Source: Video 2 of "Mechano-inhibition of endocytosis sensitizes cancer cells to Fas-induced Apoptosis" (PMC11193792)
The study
The authors ask whether slowing endocytosis, mainly with the Rho-kinase inhibitor fasudil, changes how cells respond to soluble Fas ligand (sFasL), a ligand of the death receptor Fas. They compare several cancer cell lines with noncancerous cells, including cardiomyocytes derived from induced pluripotent stem (iPS) cells.

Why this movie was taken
It is the untreated reference for the cardiomyocytes, to be compared with a companion movie of a monolayer given fasudil and sFasL for 48 hours. It shows a live monolayer of iPS-derived cardiomyocytes on tissue culture plastic, with no drug or ligand added. It is a single greyscale panel that looks like transmitted light; the paper describes no fluorescent marker for it, so brightness should not be read as a reporter signal. The file has 374 frames of 696 by 520 pixels. Frame interval, total duration, magnification and scale are not given, and no clock or scale bar is seen in the first and last frames. The species of the iPS cells is not stated (probably human).

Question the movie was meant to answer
What does the untreated monolayer do over the recording: is there any movement, and if so where in the field, in what pattern and how regularly?

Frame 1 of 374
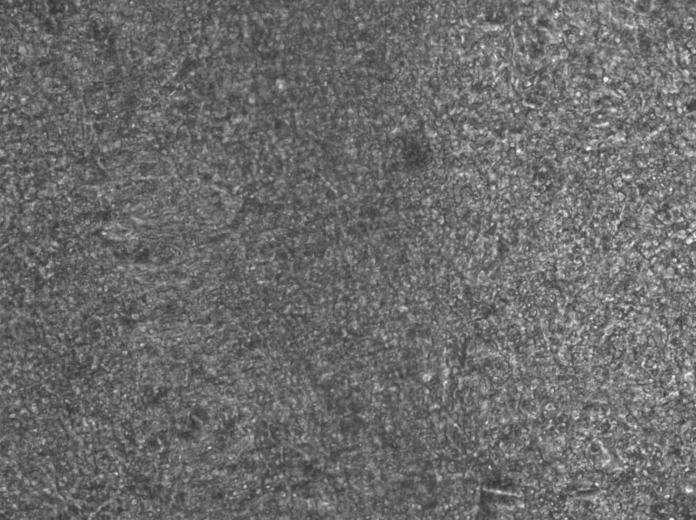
The iPS-derived cardiomyocytes form a confluent, densely packed sheet on plastic, with no bare gaps or fields of rounded, detaching cells, so the untreated culture looks intact. Contrast here comes only from how the cells refract light, and the granular texture probably reflects organelles, myofibrils and overlapping cell edges; individual borders are mostly unresolved. In one region the texture runs in curved, parallel streaks, which may mean that elongated cells or their myofibrils are locally aligned, though sarcomeres cannot be seen.

In cultures of this kind, cardiomyocytes usually depolarise spontaneously. Calcium entering through L-type channels triggers further release from the sarcoplasmic reticulum, calcium binding to troponin lets myosin pull on actin, and the cell relaxes as calcium is pumped back. Gap junctions pass the depolarisation between neighbours, so a well-coupled sheet tends to beat together, while poorly coupled patches can beat separately or stay quiet.

The study asks whether slowing endocytosis with fasudil, which could keep more Fas at the surface, makes cells more sensitive to sFasL, and whether noncancerous cardiomyocytes are spared. This drug-free sheet provides the contractile baseline. One frame cannot distinguish a resting from a contracting sheet; repeated displacement and recoil of the texture would reveal beating.

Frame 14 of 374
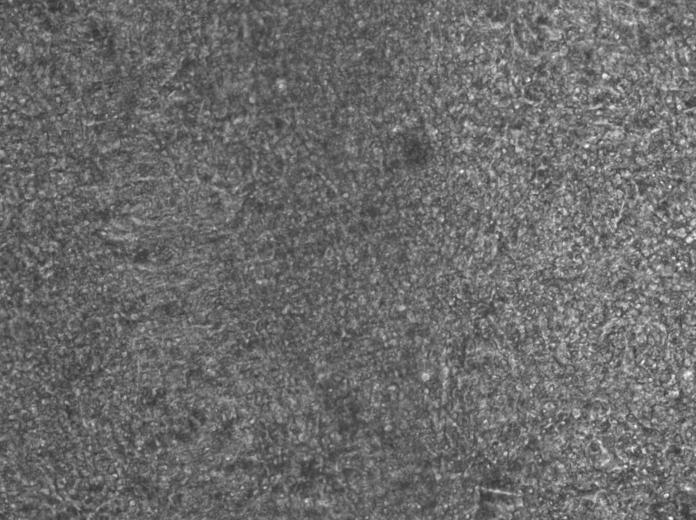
The cardiomyocytes are already moving when the recording opens, so it probably starts partway through a beat. From frame 1 to about frame 10, granules in the sheet's more refractile half slide steadily towards the smoother half, slowing as they go. Texture over most of the field draws together, by roughly half a percent in area, while one corner of the refractile half, around a rounded cell outline, spreads. Neighbouring regions changing area in opposite senses are hard to explain by a shift of the dish or of focus; they fit cells pulling on attached neighbours. Between frames 11 and 14 the movement reverses sharply and granules start back the other way; the step at frame 13 is abrupt enough that a frame or two may be missing.

The likely engine is a spontaneous action potential: calcium release lets myosin shorten the myofibrils, and cells fixed to plastic and to each other move only slightly. Which of these two movements is shortening and which is release cannot be settled without seeing a beat begin. The sheet stays confluent.

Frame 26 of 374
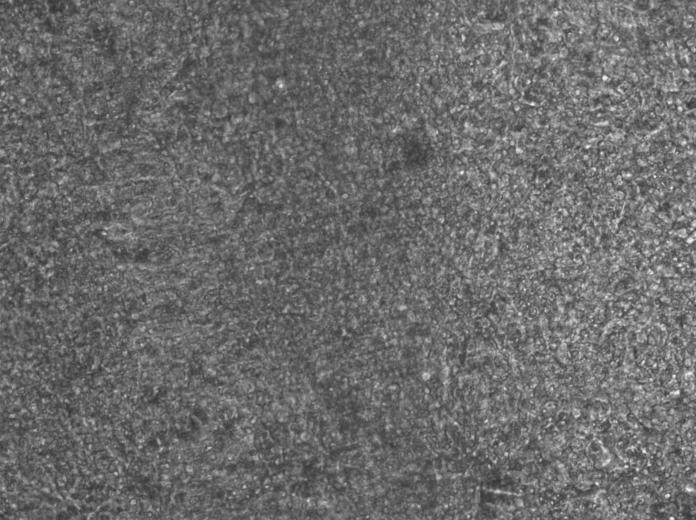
The cardiomyocytes finish the movement in progress at frame 14 and come to rest. From frame 14 to about frame 18, granules in the more refractile half complete their return away from the smoother half, and texture over most of the sheet, briefly a little more spread than at rest, tightens back. By about frame 21 nothing moves in either half, and the pattern then holds to frame 26. The smoother half takes part, most clearly along the edge of the field where its streaks are curved, so the movement is not confined to one region.

Motion that dies away everywhere into stillness is more likely the end of a beat than drift or a change of focus. Final relaxation probably follows calcium removal, mainly by SERCA into the sarcoplasmic reticulum and by sodium-calcium exchange out of the cell. As crossbridges detach, stretched adhesions and elastic proteins such as titin bring the cells back to length. Movement in both halves fits electrical coupling, but passive tugging could also spread it. One partly recorded beat cannot establish a rhythm.

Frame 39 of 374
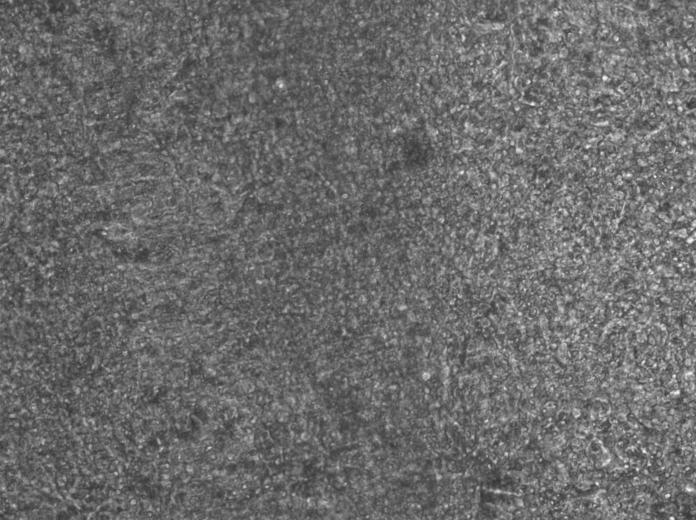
The cardiomyocytes stay at rest through this interval. From frame 26 to 39, the granules, fine streaks and curved, aligned texture keep their positions in both halves of the sheet, with no change beyond slight flicker. The quiet phase that began around frame 21 has therefore lasted about 18 frames, with cells at a stable resting length. This stillness argues against slow drift of the dish or focus as the source of the earlier movement, which started and stopped within about 20 frames.

Mechanical rest need not mean electrical silence. Other human iPS-derived cardiomyocytes are often immature: with little inward-rectifier potassium current and with a contribution from funny current, they depolarise spontaneously towards the next action potential (PMC6990378). That may be happening here, but it would not be visible without a voltage or calcium reporter. Because the start of the earlier beat was not recorded, no cycle length can be given yet.

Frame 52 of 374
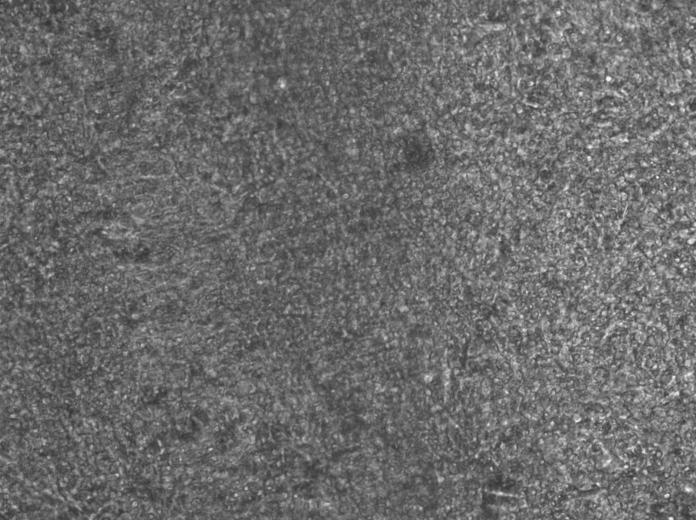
The cardiomyocytes contract, and this time the onset is caught. The sheet rests through frame 46; at frame 47 it begins to move, and by frame 52 it is close to its peak. Texture in one corner of the more refractile half, around a rounded cell outline, converges and loses about 3% of its area. Granules elsewhere in that half are drawn towards this corner, away from the smoother half, and the rest of the sheet is stretched by about half a percent. The smoother half moves about half as far on average, although part of its edge moves nearly as much as the refractile cells. Simultaneous shortening in one place and stretching around it is contraction, and a shift of the dish or of focus would not produce it.

A pacemaking depolarisation probably reached threshold, triggering calcium release and crossbridge pulling. Strongly moving regions reach half of their excursion within about a frame of each other, as expected of a well-coupled sheet, so no travelling wave is resolved. The corner wins the pull, perhaps because those cells are thicker or richer in myofibrils; this need not be where the excitation starts. Following the earlier movement, repeated spontaneous beating is now the best explanation.

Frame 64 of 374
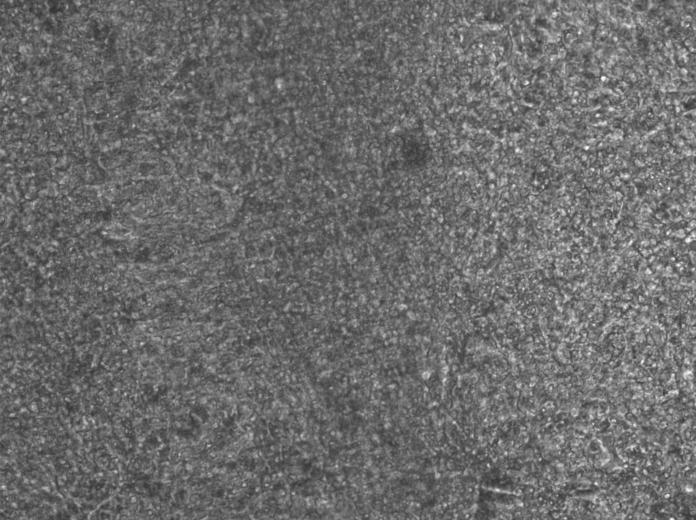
The cardiomyocytes relax from this contraction, but the sheet does not simply stop at its resting position. Displacement peaks near frames 52 to 54 and then reverses. Granules in the more refractile half pass back through their resting position around frame 60 and keep going towards the smoother half until frame 64. Over the same frames the contracting corner lengthens from about 3% shortened to its resting area, while the rest of the sheet goes from stretched to about 0.6% smaller than at rest.

The corner thus seems to release first, and the cells it had been stretching then shorten below their resting length. Probably all the cells are activated together and the stronger corner dominates early; as its calcium falls and crossbridges detach, neighbours still generating tension can shorten. Later activation of those neighbours, or pull from cells outside the field, would look similar. Elastic recoil alone is less likely to carry attached cells well past rest. The opposite area changes rule out a uniform shift of the dish as the whole cause, though a shared component is possible. The return takes longer than the outward pull, which took about five frames.

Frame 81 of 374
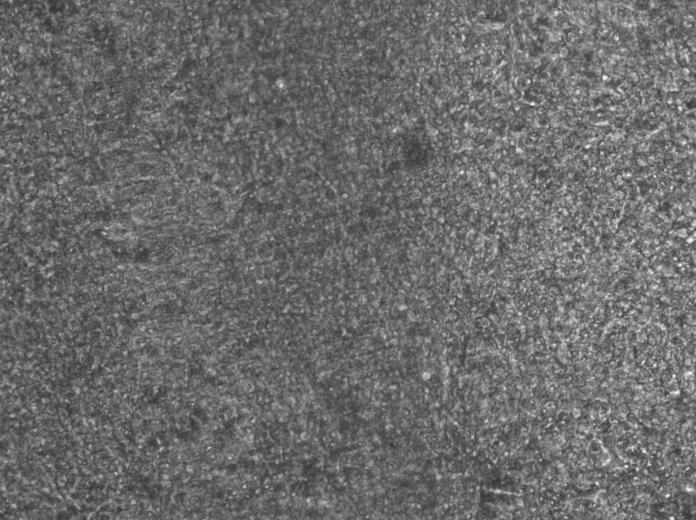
The cardiomyocytes complete the same beat; no new contraction starts. Granules in the more refractile half stay on the far side of their resting position, towards the smoother half, to about frame 70, while most of the sheet remains slightly shortened and the once-contracting corner slightly spread. Between frames 70 and 73 the granules swing back and texture outside the corner becomes about 0.3% more spread than at rest. The sheet then creeps to stillness by about frame 79.

The swing resembles the reversal seen at frames 11 to 14, so that early movement was probably the end of a previous beat. The late tension seems to be released at last as calcium is cleared and crossbridges detach. The small extra stretch may come from another patch, such as cells along the edge of the smoother half, letting go last, but that is a guess. The step at frame 71 is sharper than cells usually relax and probably includes a frame or two missing from the recording.

The whole movement therefore lasts about 32 frames from onset at frame 47: a fast outward pull, a slower return past rest, and a final resettling.

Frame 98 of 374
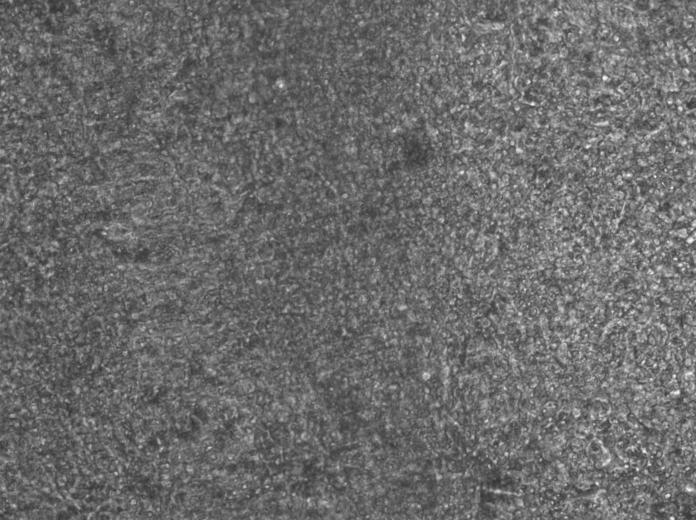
The cardiomyocytes stay mechanically at rest through this interval. Granules and fine streaks in the more refractile half and the curved, aligned texture in the smoother half keep their positions from frame 81 to 98, with only slight flicker. They lie where they lay before the contraction at frame 47, so the cells have returned to their resting length and the beat left almost no lasting change in the sheet.

Fifty-one frames have passed since that onset, with no further beat. Movement occupied about 32 of them and rest the last 20 or so, much as the sheet also lay still between about frames 21 and 46. The pause is expected while the membrane recovers and pacemaking currents bring it back towards threshold, although this unlabelled view shows neither voltage nor calcium. With only one recorded onset, no interval can be measured yet; contractions too weak to see cannot be excluded, but nothing here suggests them.

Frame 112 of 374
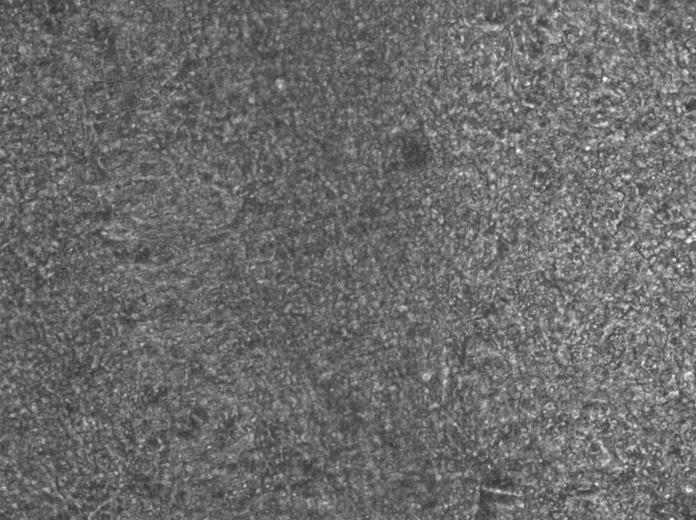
The cardiomyocytes contract again and are already past the peak by the end of this interval. They rest through frame 101, begin to move at frame 102 and peak near frame 107. The same corner of the more refractile half shortens by about 3%, the rest of the sheet is stretched by about half a percent, and granules in the refractile half are again drawn away from the smoother half. From about frame 109 the corner begins to release. At frame 112 the granules leap in a single step through their resting position and beyond it, towards the smoother half. Cells are unlikely to relax that abruptly when the previous beat took about five frames over the same path, so a few frames are probably missing here.

The displacement pattern closely repeats that of the beat at frame 47, which suggests that the same cells are activated in much the same way each time. The two onsets are 55 frames apart, the first full interval in this recording. Near-simultaneous movement in both halves again fits fast spread through gap junctions, with passive pulling contributing, and no starting site is resolved.

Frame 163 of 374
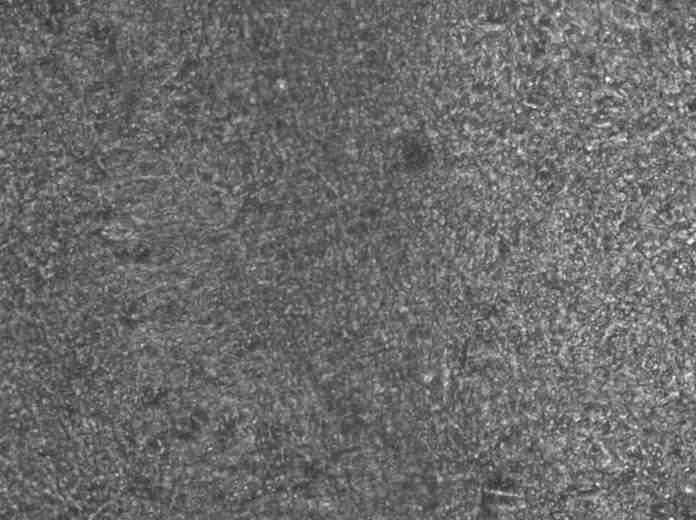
The cardiomyocytes finish one beat, rest, and go through the first half of another. After frame 112 granules in the more refractile half stay displaced towards the smoother half, with most of the sheet slightly shortened, until about frame 120. They swing back between frames 121 and 126 and are still by about frame 130. The rest then lasts until frame 153.

A new contraction begins at frame 154 and peaks near frame 159, with the same corner of the refractile half shortening by about 3% and stretching the cells around it. By frame 163 it is already relaxing: the corner has regained some of its area, but granules remain drawn away from the smoother half. The graded pull, about twice as strong in the refractile half as in the smoother half, repeats that of the two earlier beats.

This onset follows the last by 52 frames, against 55 before, and frames appear to be missing from the intervening relaxation. Spontaneous firing therefore looks close to regular, as expected if one pacemaking source drives this area, though two intervals are few.

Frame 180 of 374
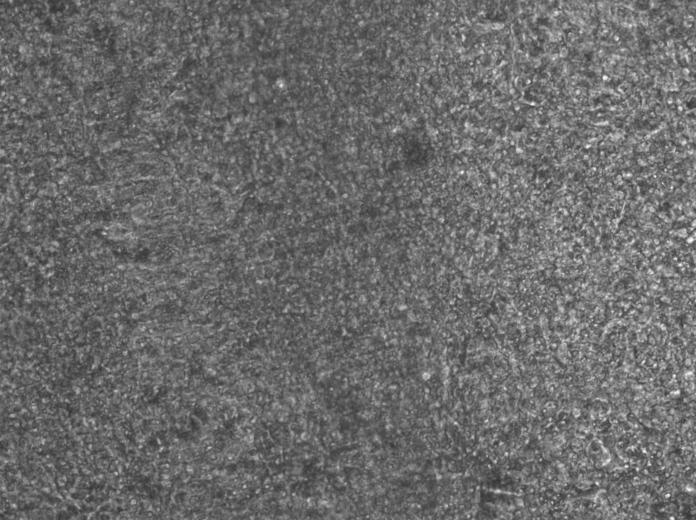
The cardiomyocytes complete the beat that began at frame 154. Granules in the more refractile half are still drawn away from the smoother half at frame 163, pass through their resting position near frame 166, and continue towards the smoother half until about frame 173. As in earlier beats, the contracting corner relaxes first, and the rest of the sheet then becomes about 0.6% smaller than at rest. Tension remaining in those neighbouring cells after the corner lets go explains this better than recoil alone.

Between frames 173 and 176 the cells leap back to rest in three abrupt steps. The same final relaxation took about a dozen frames in the beat before frame 80, so the recording has probably lost some 10 to 12 frames here and the cells did not really relax faster. From about frame 177 to 180 the sheet is still, in its earlier resting pattern. Falling calcium would let the last crossbridges detach while stretched elastic proteins and adhesions restore cell length. The sheet remains intact.

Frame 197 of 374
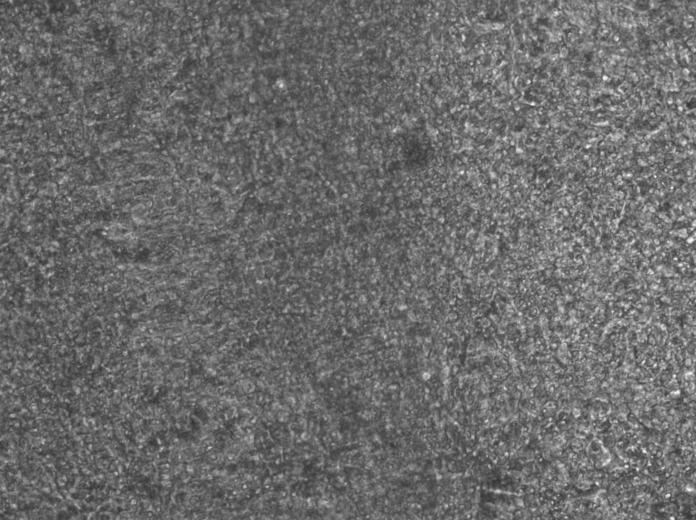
The cardiomyocytes stay mechanically at rest between contractions. From frame 180 to 197, granules and short arcs in the more refractile half, and the curved streaks in the smoother half, hold their positions with no change beyond slight flicker. The sheet remains confluent, and the texture is the same resting pattern seen before the last contraction, so the cells have fully regained their resting length.

No new contraction is visible in the 43 frames since the onset at frame 154. That is shorter than both earlier intervals of 55 and 52 frames, so the pause is expected, and several frames missing from the last relaxation make the true elapsed time somewhat longer than the count suggests. The membrane may be drifting towards threshold as calcium stores refill, but this label-free view cannot show that.

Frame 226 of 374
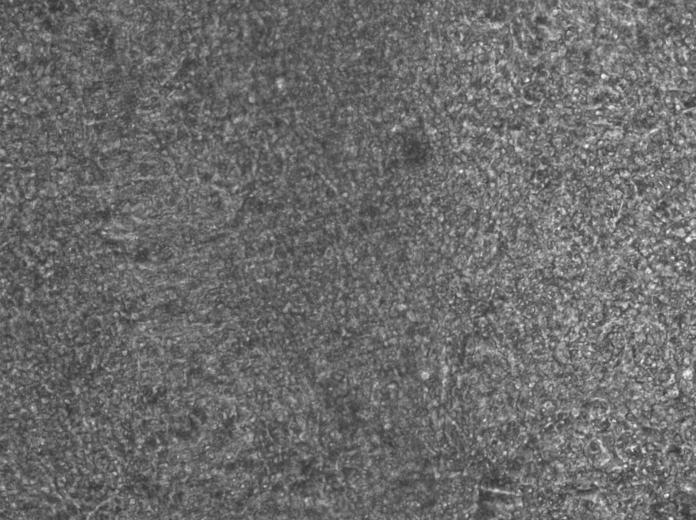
The cardiomyocytes contract again and run through most of one beat. They rest through frame 204, start to move at frame 205 and peak near frames 209 to 210, as the same corner of the more refractile half shortens by about 3% and draws the surrounding sheet towards it. The corner then releases. Granules pass back through their resting position near frames 216 to 217 and go on towards the smoother half, where they remain until about frame 225. During this second phase most of the sheet is up to about 0.6% smaller than at rest, which fits neighbours still holding tension after the corner has relaxed. By frame 226 they are starting to return, so this beat is not yet complete.

The overshoot belongs to the same beat and is not a second contraction, since every beat followed this far has shown it. The abrupt step at frame 219 probably hides two or three missing frames.

This onset follows the last by 51 frames, after 55 and 52. Allowing for the frames that seem to be missing, especially around frames 174 to 176, the underlying intervals are nearly equal, so the pacing looks steady.

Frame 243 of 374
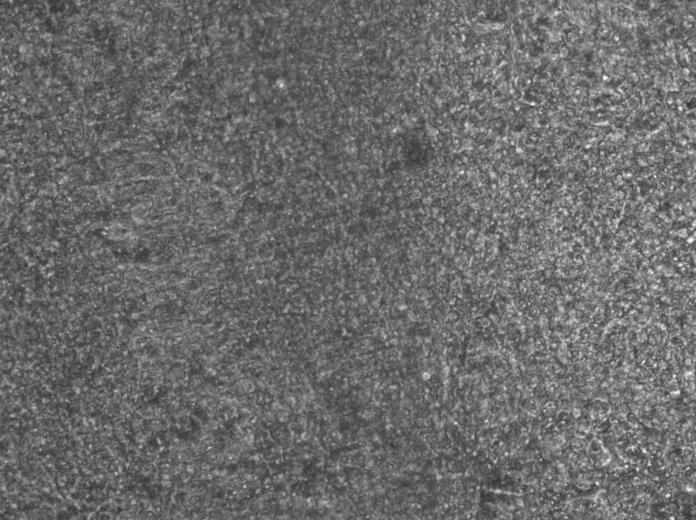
The cardiomyocytes finish the beat that began at frame 205, then rest. From frame 226 to 229 granules in the more refractile half return away from the smoother half to their resting position. Around frames 228 to 230 texture outside the refractile corner is briefly about 0.3% more spread than at rest, and this fades by about frame 234. Both halves then hold still to frame 243.

The last tension in the sheet has probably been released as calcium falls and crossbridges detach. The brief extra spread, also seen at the end of earlier beats, suggests that not all patches let go at once: cells that are still shortened can stretch neighbours that have already relaxed. Medium or dish movement could add a shared shift but would not stretch the sheet. Because the movement returns to the established resting pattern and follows the same sequence as before, no separate early beat is needed to explain it, and the long cycle remains the only rhythm in evidence.

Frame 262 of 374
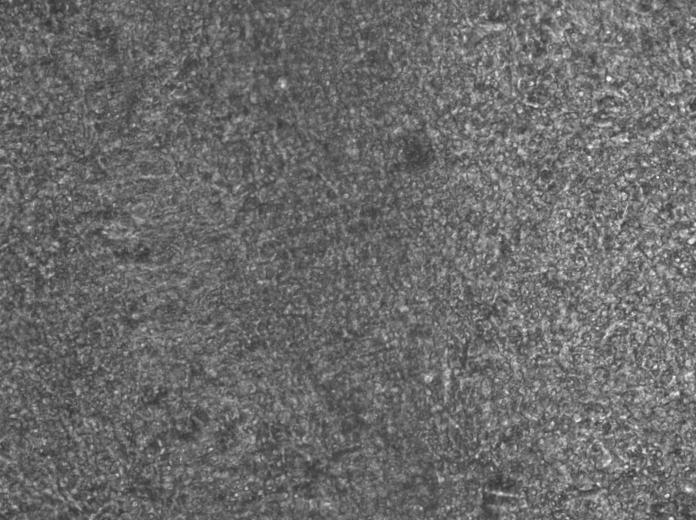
The cardiomyocytes rest through frame 260 and then contract again. Movement begins at frame 261, and by frame 262 the sheet is already at its peak: the corner of the more refractile half has shortened by about 3%, the rest of the sheet is stretched by about half a percent, and granules have stepped away from the smoother half. Landmarks near the middle and in much of the smoother half move the same way but less.

Earlier beats took about five frames to reach this point, so the single-frame rise more probably reflects missing frames than a faster contraction. The final pattern is the same, which suggests that the contraction itself is unchanged and that the same corner again pulls hardest.

This onset follows the one at frame 205 by 56 frames, after intervals of 55, 52 and 51. The sheet lay still for about 25 frames beforehand. The spread is small, and part of it comes from frames lost in the relaxations, so the cells probably fire from one fairly steady pacemaking source.

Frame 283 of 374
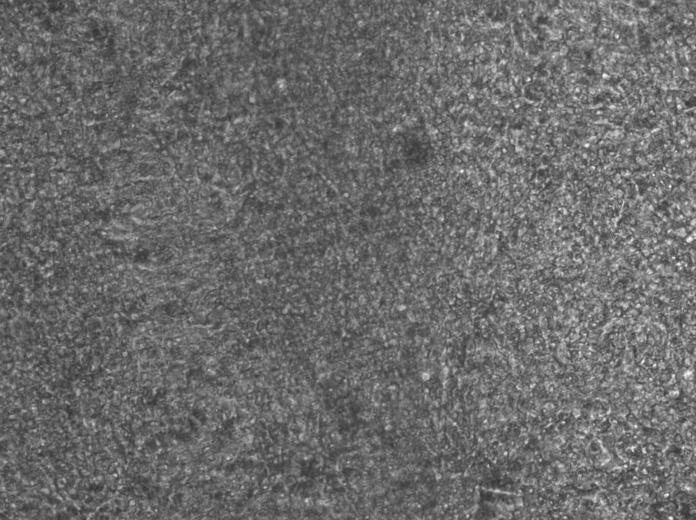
The cardiomyocytes relax from the contraction at frame 262. The corner of the more refractile half releases steadily, and granules pass back through their resting position near frames 269 to 270. They continue towards the smoother half until about frame 281, with most of the sheet up to about 0.6% smaller than at rest. This is the late phase seen in every beat so far, in which cells that had been stretched by the corner shorten once it lets go.

By frame 283 the granules have jumped most of the way back away from the smoother half, and texture outside the corner is about 0.3% more spread than at rest. This is the closing step of the same beat, made sharper by a few missing frames, and not a new contraction: the corner does not shorten by its usual 3%, and the step comes at the point where earlier beats also ended. Its timing, about 22 frames after onset, matches those earlier endings. Falling calcium and detaching crossbridges probably release the last tension, while the sheet has not yet fully settled.

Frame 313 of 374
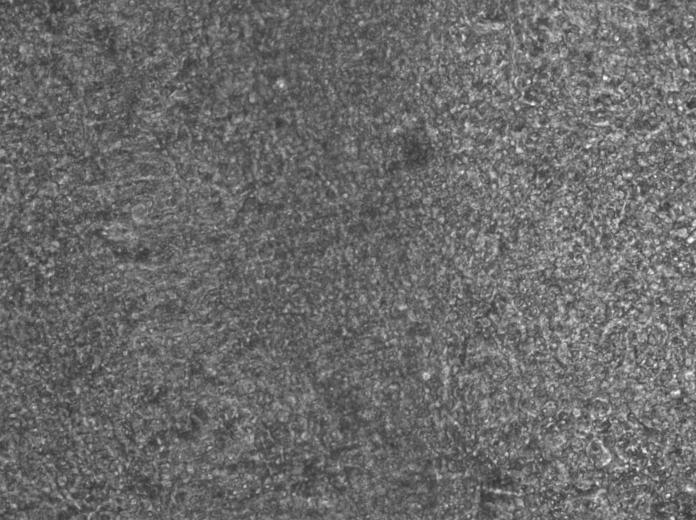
The cardiomyocytes settle from the end of the last beat and then rest. From frame 283 to about frame 289, granules in the more refractile half and the curved texture in the smoother half creep the last short distance to their resting positions, as the slight extra spread of the sheet fades. Both halves then hold still to frame 313. This fits the final release of tension as calcium is cleared and the last crossbridges detach.

The rest has lasted about 24 frames, and 52 frames have passed since the onset at frame 261, within the range of the earlier intervals of 51 to 56. A new contraction may therefore be close, but by frame 313 no granule has moved. A slight gain in texture contrast in the last two frames comes without displacement, so it is probably a change in focus or compression and should not be read as the start of a beat. The sheet remains confluent.

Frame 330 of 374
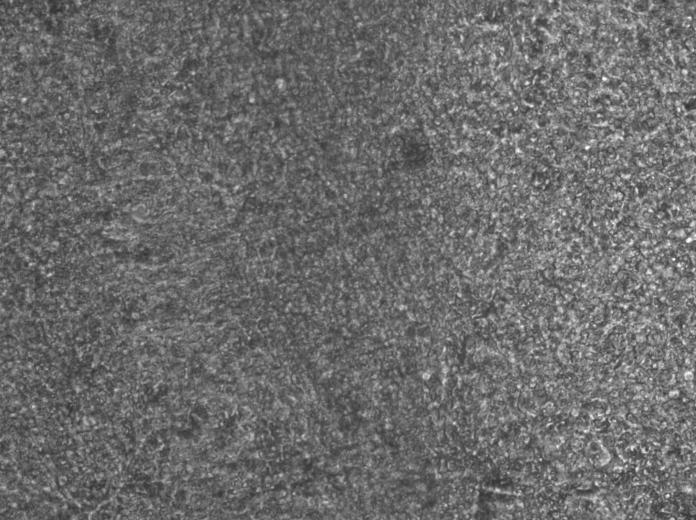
The cardiomyocytes contract once more and then relax. They rest through frame 315, begin to move at frame 316 and peak near frame 321. The same corner of the more refractile half shortens by about 3%, granules in that half are drawn away from the smoother half, and the surrounding sheet is stretched. Most of the smoother half moves the same way, about half as far. The corner then releases; granules cross their resting position at frame 326 and by frame 330 lie beyond it, towards the smoother half. Most of the sheet is now about half a percent smaller than at rest, so neighbouring cells are probably still holding tension. The step at frame 326 is sharp enough to hide about two missing frames.

Fine texture gains contrast gradually across frames 312 to 320 and stays that way. It starts before the contraction and does not reverse with it, so it says nothing about the cells' force.

This onset follows the last by 55 frames, within the earlier 51 to 56. Six onsets with the same pattern make a regular spontaneous rhythm the best reading.

